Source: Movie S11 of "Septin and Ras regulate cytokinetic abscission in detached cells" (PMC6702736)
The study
The authors compare human BJ fibroblasts (hTERT-immortalised, non-transformed) with BJ cells expressing SV40 large T antigen (BJ-LT), with or without oncogenic HRas. They ask how cell division depends on adhesion, and what happens to cells whose cytokinesis has been disturbed.

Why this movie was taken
It follows adherent BJ-LT cells. Mitotic cells were collected by shake-off, plated on a fibronectin-coated surface, treated with 0.5 µM cytochalasin D (blocks actin polymerisation) for 1 h, then kept about 25 h without drug. Single panel: phase contrast overlaid with red SiR-DNA (1:1000), a live DNA dye. A red arrow in the first frame marks a cell to follow. The printed clock runs from 0:00:48 to 24:58:26 (h:min:s), 293 frames, so about 5 min apart on average. The clock probably starts after drug removal, but this is not stated outright. Scale bar 20 µm.

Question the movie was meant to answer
What happens to the marked BJ-LT cell and its nuclei over the day after brief cytochalasin D treatment?

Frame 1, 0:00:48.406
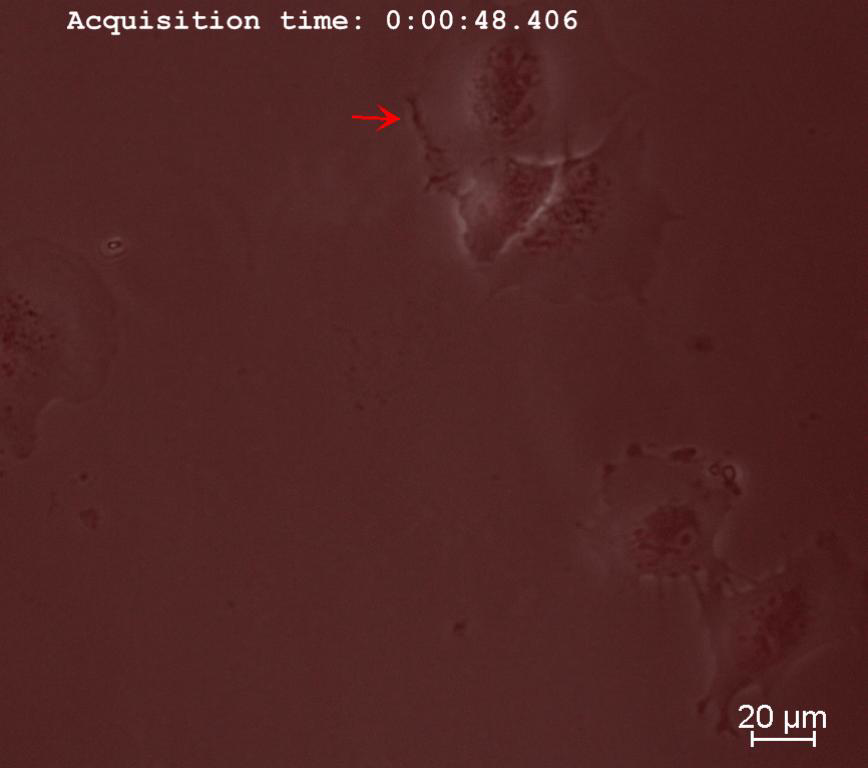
These are human fibroblasts attached to fibronectin through integrins, which link to the actin that drives spreading and migration. Actin also divides the cell: after the chromosomes separate, RhoA switches on formin and myosin II beneath the equatorial membrane, the resulting ring constricts, and the ESCRT machinery later cuts the remaining bridge. Cytochalasin D caps growing filament ends, so a dose given during mitosis can stop furrowing while the microtubule spindle still separates the chromosomes, leaving two nuclei in one cell. Large T antigen inactivates p53 and pRb, so such a cell may be able to enter another cycle with doubled DNA and centrosomes. The movie tests whether the marked cell stays binucleate, separates late or divides again.

No cell here is rounded up as in mitosis. The cells already have broad, thin lamellae and granular central regions, so they appear to have left mitosis and have enough working actin to spread, probably because the drug's effect is reversing. The arrow points to a thin process beside a crowded group whose bright borders suggest overlapping or retracting edges, so the marked cell's outline is uncertain. SiR-DNA barely rises above background, probably because the dye is still loading, so I cannot yet count its nuclei or say whether cytokinesis failed.

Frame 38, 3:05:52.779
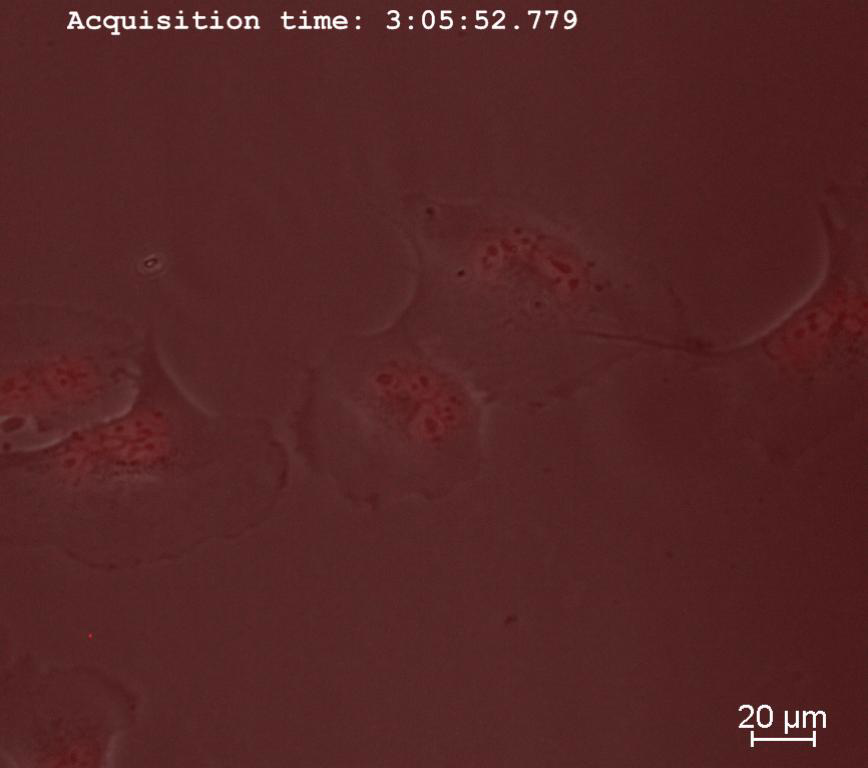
The marked fibroblast has recovered an actin-driven leading edge and is crawling. The arrow stays in place for the first hour while this upper cell's lamella broadens toward it, so the thin process I could not assign was its margin. Arp2/3-branched actin is probably pushing that edge out while integrin adhesions give it grip. The cell then moves its chromatin roughly 40 µm, and the tight group opens up. One neighbour pulls away, leaving a thin strand toward the marked cell. I read it as a retraction fibre or trailing tail rather than a cytokinetic bridge, since these cells began as separate, spread bodies.

SiR-DNA has now loaded enough to outline chromatin around dark nucleoli, so the nuclei are in interphase. In the marked cell it forms two adjoining patches within one cytoplasm, and the rounder neighbour below looks similar. That fits two nuclei left by failed cytokinesis, although a single lobed nucleus is not excluded. No furrow or mitotic rounding is visible.

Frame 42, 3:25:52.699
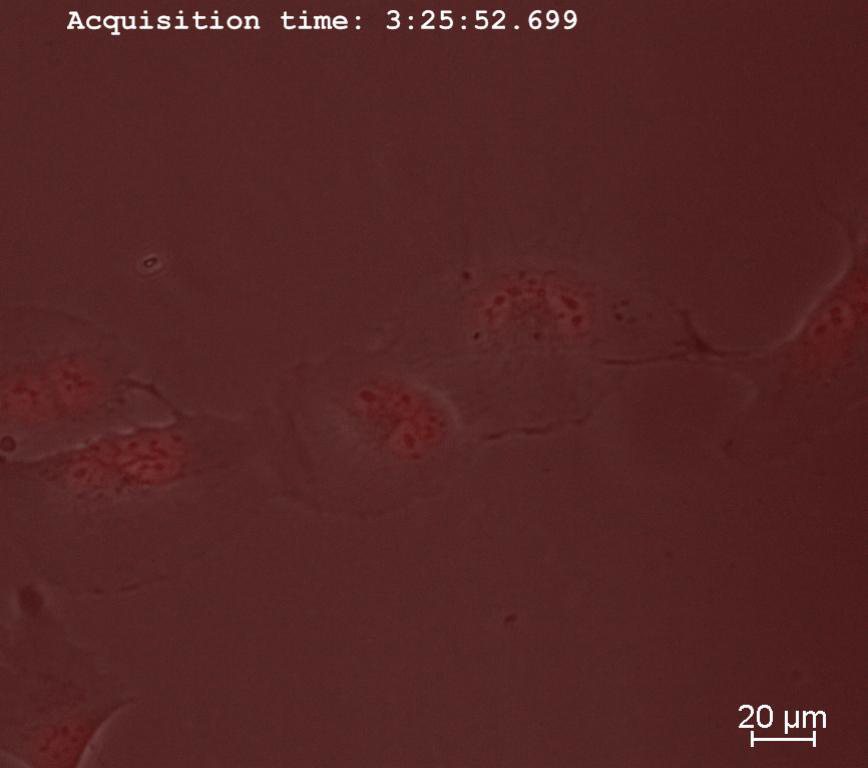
The marked fibroblast is moving its nuclei and body toward its lower lamella, away from its upper margin. Its chromatin travels about 14 µm in 20 min as that upper margin withdraws, so both patches move with one cell body. Actomyosin contraction at the rear, coupled to the nuclei through LINC complexes, is a probable driver. On the opposite side the lower edge advances modestly and shows a dark, wavering fold that changes shape every few minutes. I read this as ruffling: Arp2/3-driven membrane that lifts where adhesion is weak.

The SiR-DNA patches now flank a paler zone, which may hold the centrosomes and Golgi. They remain linked along an arc, so two touching nuclei or one horseshoe-shaped nucleus are both possible. Nucleoli persist, indicating interphase.

The strand toward the neighbour persists and forks where the marked cell's tapered margin meets it, but it neither thins to breaking nor draws the cells apart. That fits a retraction fibre or trailing tail; abscission is not seen. The dark spot beside the fork keeps its place even when the rest of the field shifts, so it lies in the optical path and is not a midbody.

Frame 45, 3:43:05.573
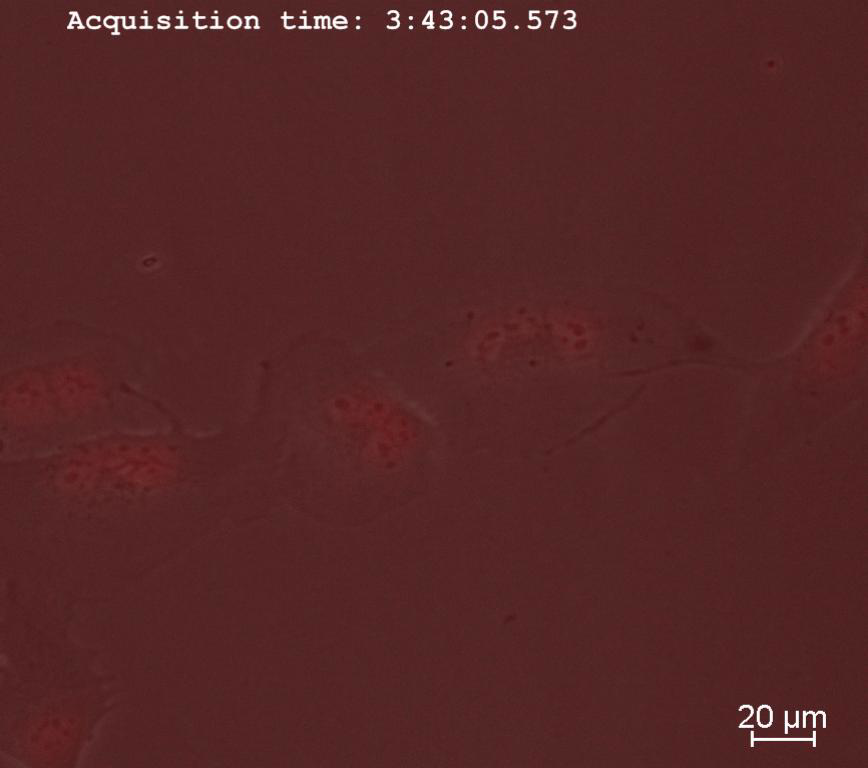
The marked fibroblast carries its chromatin another 10 µm or so toward its lower lamella, moving a little more slowly but not stopping. The move continues the earlier translocation, which probably depends on actomyosin pulling on the nuclei. Its two SiR-DNA patches travel together and the arc linking them flattens, with the patches slightly farther apart. Chromatin still joins them, so two touching nuclei remain likely but unproven. Nucleoli persist, and no rounding or furrow appears.

The fork at the strand loses its upper prong while the strand stays continuous. The prong was the marked cell's tapered margin, which has probably peeled off the strand as the cell moved on; this is not abscission. The lower ruffle fades and a new oblique fold appears elsewhere, though weaker contrast between makes its timing uncertain.

The rounder neighbour is also migrating: its curved chromatin shifts about 8 µm away from the marked cell, its far lamella advances, and a bright, thicker border follows at its rear. Both cells therefore have motile actin again, so any binucleation has not stopped them crawling.

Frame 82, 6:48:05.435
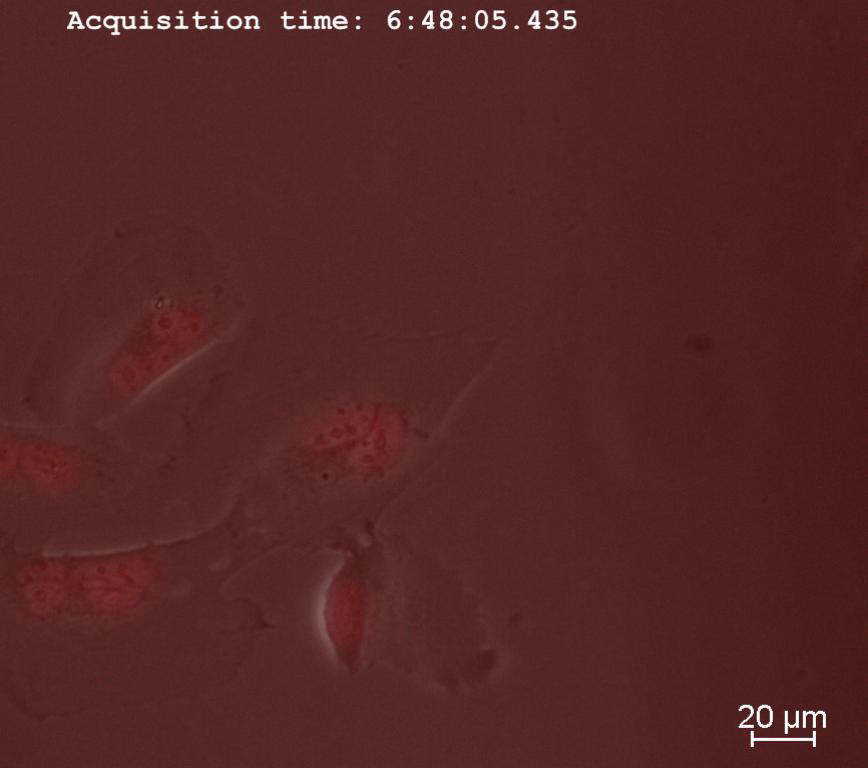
The marked fibroblast stays in interphase and turns toward the crowded group, carrying its chromatin roughly 60 µm in three hours. Its straight, tapering border on the opposite side is probably an actomyosin-tensioned rear edge. The chromatin arc around the pale zone compacts into two abutting lobes divided by a dark crease, with nucleoli intact. This strengthens the case for two nuclei pressed together, although a deeply folded single nucleus remains possible. A companion below now shows two clearly separated nuclei apparently within one cytoplasm, the best evidence so far of binucleation, probably from failed cytokinesis. The rounder neighbour also shows two lobes meeting at a straight crease, so it may be binucleate too.

The strand loses its connection with the marked cell by about 4:43, then shortens back into the departing neighbour over the next 15 min, supporting a trailing tail over a cytokinetic bridge.

A fibroblast with one visible nucleus migrates in behind a ruffling lamella. Its nucleus then narrows beside a bright, thick border, probably squeezed as the cell body contracts; the spread lamella argues against mitotic rounding.

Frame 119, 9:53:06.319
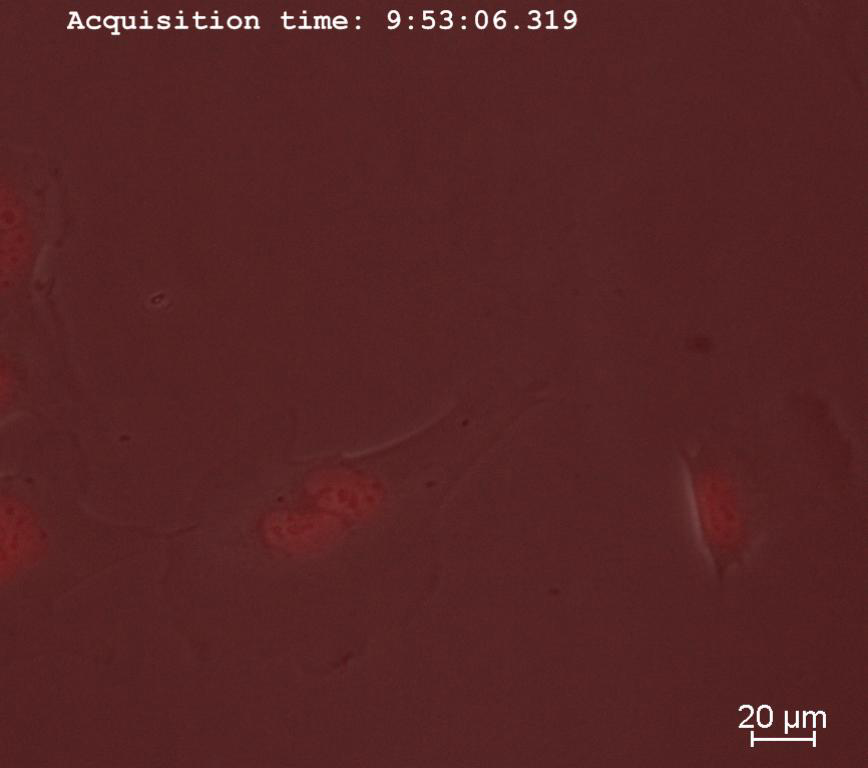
The marked fibroblast remains in interphase, and its two chromatin lobes now look like two oval nuclei in one cytoplasm. From about 7:18 they lie against each other along a clear boundary, each with its own nucleoli, turning together but neither fusing nor separating. The binucleate reading is now much stronger, though overlap still hides the join. No rounding or furrow appears, so there is no sign of late division.

The cell shifts its nuclei only about 25 µm. After 8:23 its polarity appears to change: a broad ruffling lamella, probably built by Arp2/3, spreads below the nuclei, while the opposite margin draws inward into a taut, concave edge, leaving a long tail. Its crowded neighbours withdraw, so contact inhibition may contribute.

The fibroblast with one visible nucleus frees its rear after 7:48 and travels roughly 120 µm in all. Its nucleus widens, narrows and widens again, supporting reversible squeezing during migration rather than mitotic entry. The binucleate companion's nuclei crowd into one patch as it moves out of view, so their separation can no longer be followed.

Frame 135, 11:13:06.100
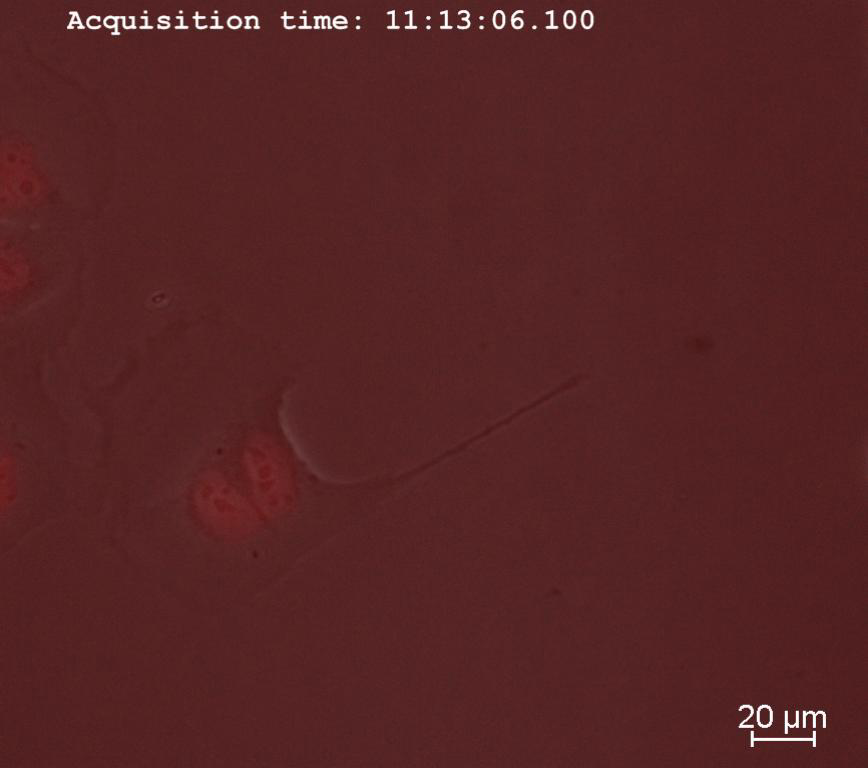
The marked fibroblast now separates its two nuclei well enough to count: from 10:48 to 11:13 each swings so that they lie side by side, with a narrow dark gap along most of their contact. Each has its own outline and nucleoli, which makes a single folded nucleus unlikely. Both stay in one cytoplasm, with no furrow or rounding, so this is nuclei repositioning in interphase rather than late cytokinesis; dynein and LINC-linked actin may turn them.

The cell carries the pair steadily about 23 µm toward its neighbours. The lamella below withdraws, while a ruffling edge appears on the neighbour-facing side by 10:18. Behind, the concave margin deepens into a taut arc and the tail thins into a straight process still anchored at its tip, suggesting actomyosin contraction outpaces adhesion release. Since the cell moves toward its neighbours, my contact-inhibition suggestion looks weaker.

The fibroblast with one visible nucleus migrates out of view undivided.

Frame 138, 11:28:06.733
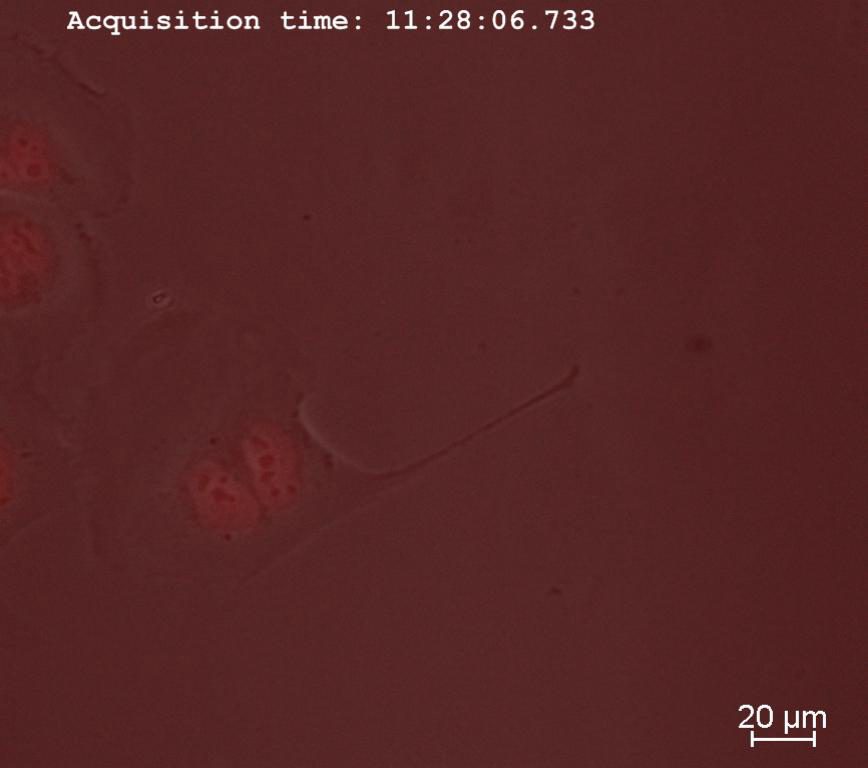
The marked fibroblast pauses its migration and keeps both nuclei in interphase. They shift only a few micrometres in 15 min, far less than the cell's recent steady travel. Each keeps its outline and nucleoli, and the gap now opens as a narrow V at one end. This further supports two nuclei over one folded nucleus; no rounding or furrow appears.

The rear now seems to relax slightly: its concave margin moves about 5 µm outward and becomes shallower. Lower local contractility, or membrane protruding back into the arc, could explain this. The tail's tip shifts inward by only 2–3 µm and ends in a small knob, perhaps an adhesion slipping, but it has not let go. The earlier folds on the neighbour-facing side fade, and by 11:23 a new broad fold lies along the upper lamella, so actin protrusion probably continues there.

The two upper neighbours advance their nuclei and ruffling edges toward the marked cell, so contact could contribute to its pause.

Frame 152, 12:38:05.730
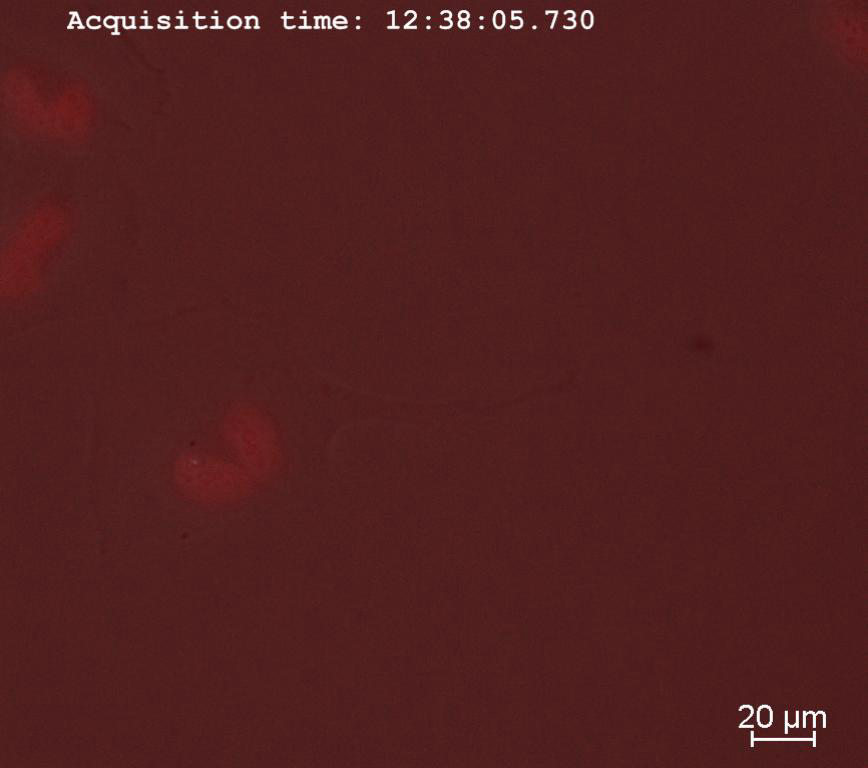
The marked fibroblast stays binucleate in interphase while changing shape more than position. Its nuclei shift only about 5–8 µm toward the upper lamella, and the V between them widens but stays closed at its base. No furrow or rounding appears. Nucleoli remain clear until 12:13; their later fading matches the general loss of focus, not chromatin condensation.

Ruffles run along the upper edge by 11:53, appear on the neighbour-facing edge at 12:03, then return above without clear net advance. A small particle moves inward from this edge, about 20 µm in the first 10 min and more slowly afterward, ending near the nuclei. It may be riding rearward-flowing actin on the cell surface, or have been engulfed.

The upper rear margin bows outward while the lower one draws in, so the tail swings about an anchored tip. Tension has probably shifted sides, rather than simply relaxing as I suggested.

The uppermost neighbour advances. The one below withdraws mostly out of view, and a nucleus returns there, probably the same cell's.

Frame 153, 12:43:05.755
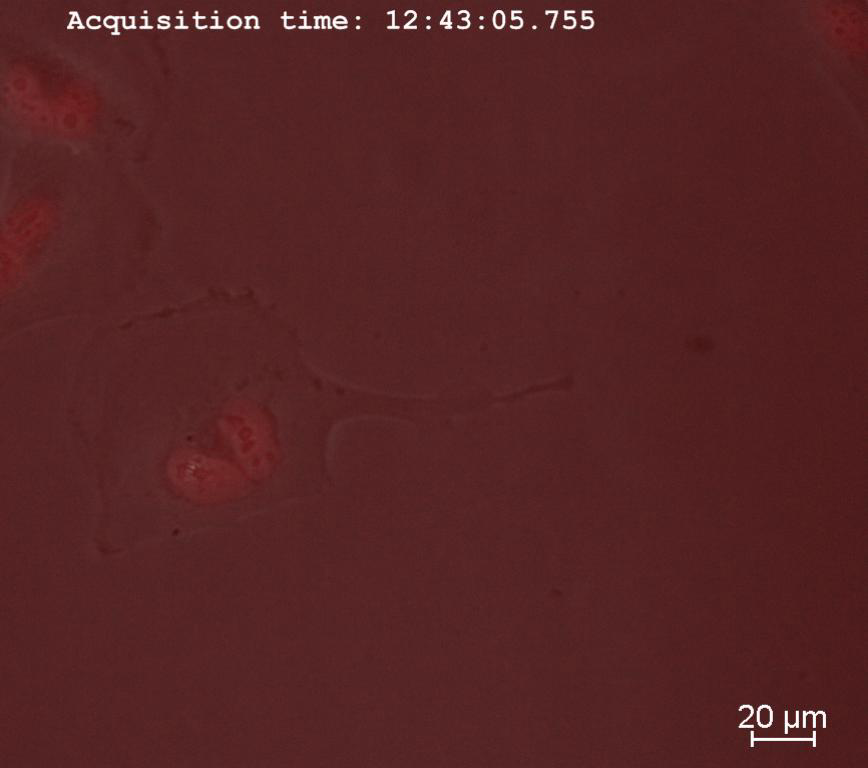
The marked fibroblast stays binucleate in interphase and hardly changes over these five minutes. As focus returns, SiR-DNA again shows several distinct nucleoli in each nucleus, and the chromatin between them is still diffuse. That confirms the earlier fading was optical, not chromosome condensation or nucleolar breakdown at mitotic entry. The two nuclei shift together by only about 2 µm and keep their V, still meeting at its base, with no furrow between them.

The cell remains flat and well spread. Dark folds along its upper edge show that this margin is still ruffling, probably through Arp2/3-built actin. Taut concave margins flank the base of the tail, whose knobbed tip is still attached, so contraction and rear adhesion remain roughly balanced.

The uppermost neighbour's chromatin also shows two lobes, each with nucleoli. It may be binucleate too, but a single folded nucleus is not excluded. The neighbour below shifts its nucleus slightly away from the marked cell.

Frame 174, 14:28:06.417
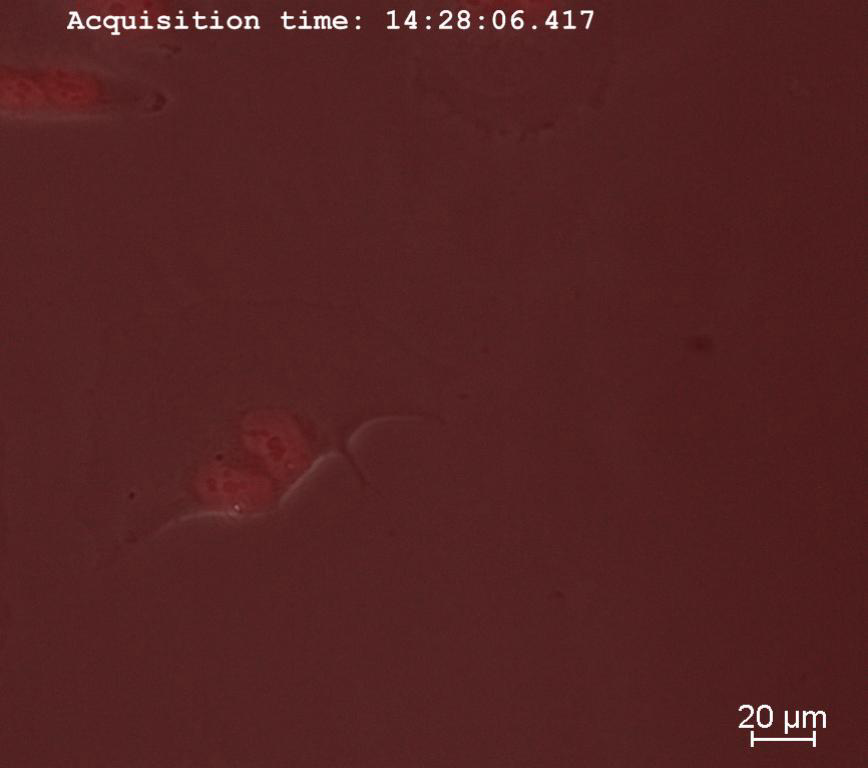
The marked fibroblast gives up its long tail: its lamella re-spreads along the tail's base from about 12:53, then the tip lets go between 13:03 and 13:18 and recoils roughly 20 µm, with only a faint strand along its old line later. The balance at the lower side then tips toward contraction. That margin pulls in against the nuclei, forming bright, thick concave arcs between anchored points by 13:53, probably actomyosin cables spanning the remaining adhesions. A broad fan of lamella persists on the opposite side, with ruffles shifting along it until its thin edge becomes hard to trace. The cell's rear has thus probably moved to the lower side, although its nuclei drift only about 10 µm toward the old tail, not yet toward the fan.

Both nuclei stay in contact, with nucleoli and diffuse chromatin, so the cell remains a binucleate interphase cell.

The neighbour below the uppermost one reveals two nuclei in line by 13:53 as it narrows into a spindle, making it another probable binucleate cell. The uppermost neighbour largely leaves view, and another fibroblast's ruffling lamella enters from above.

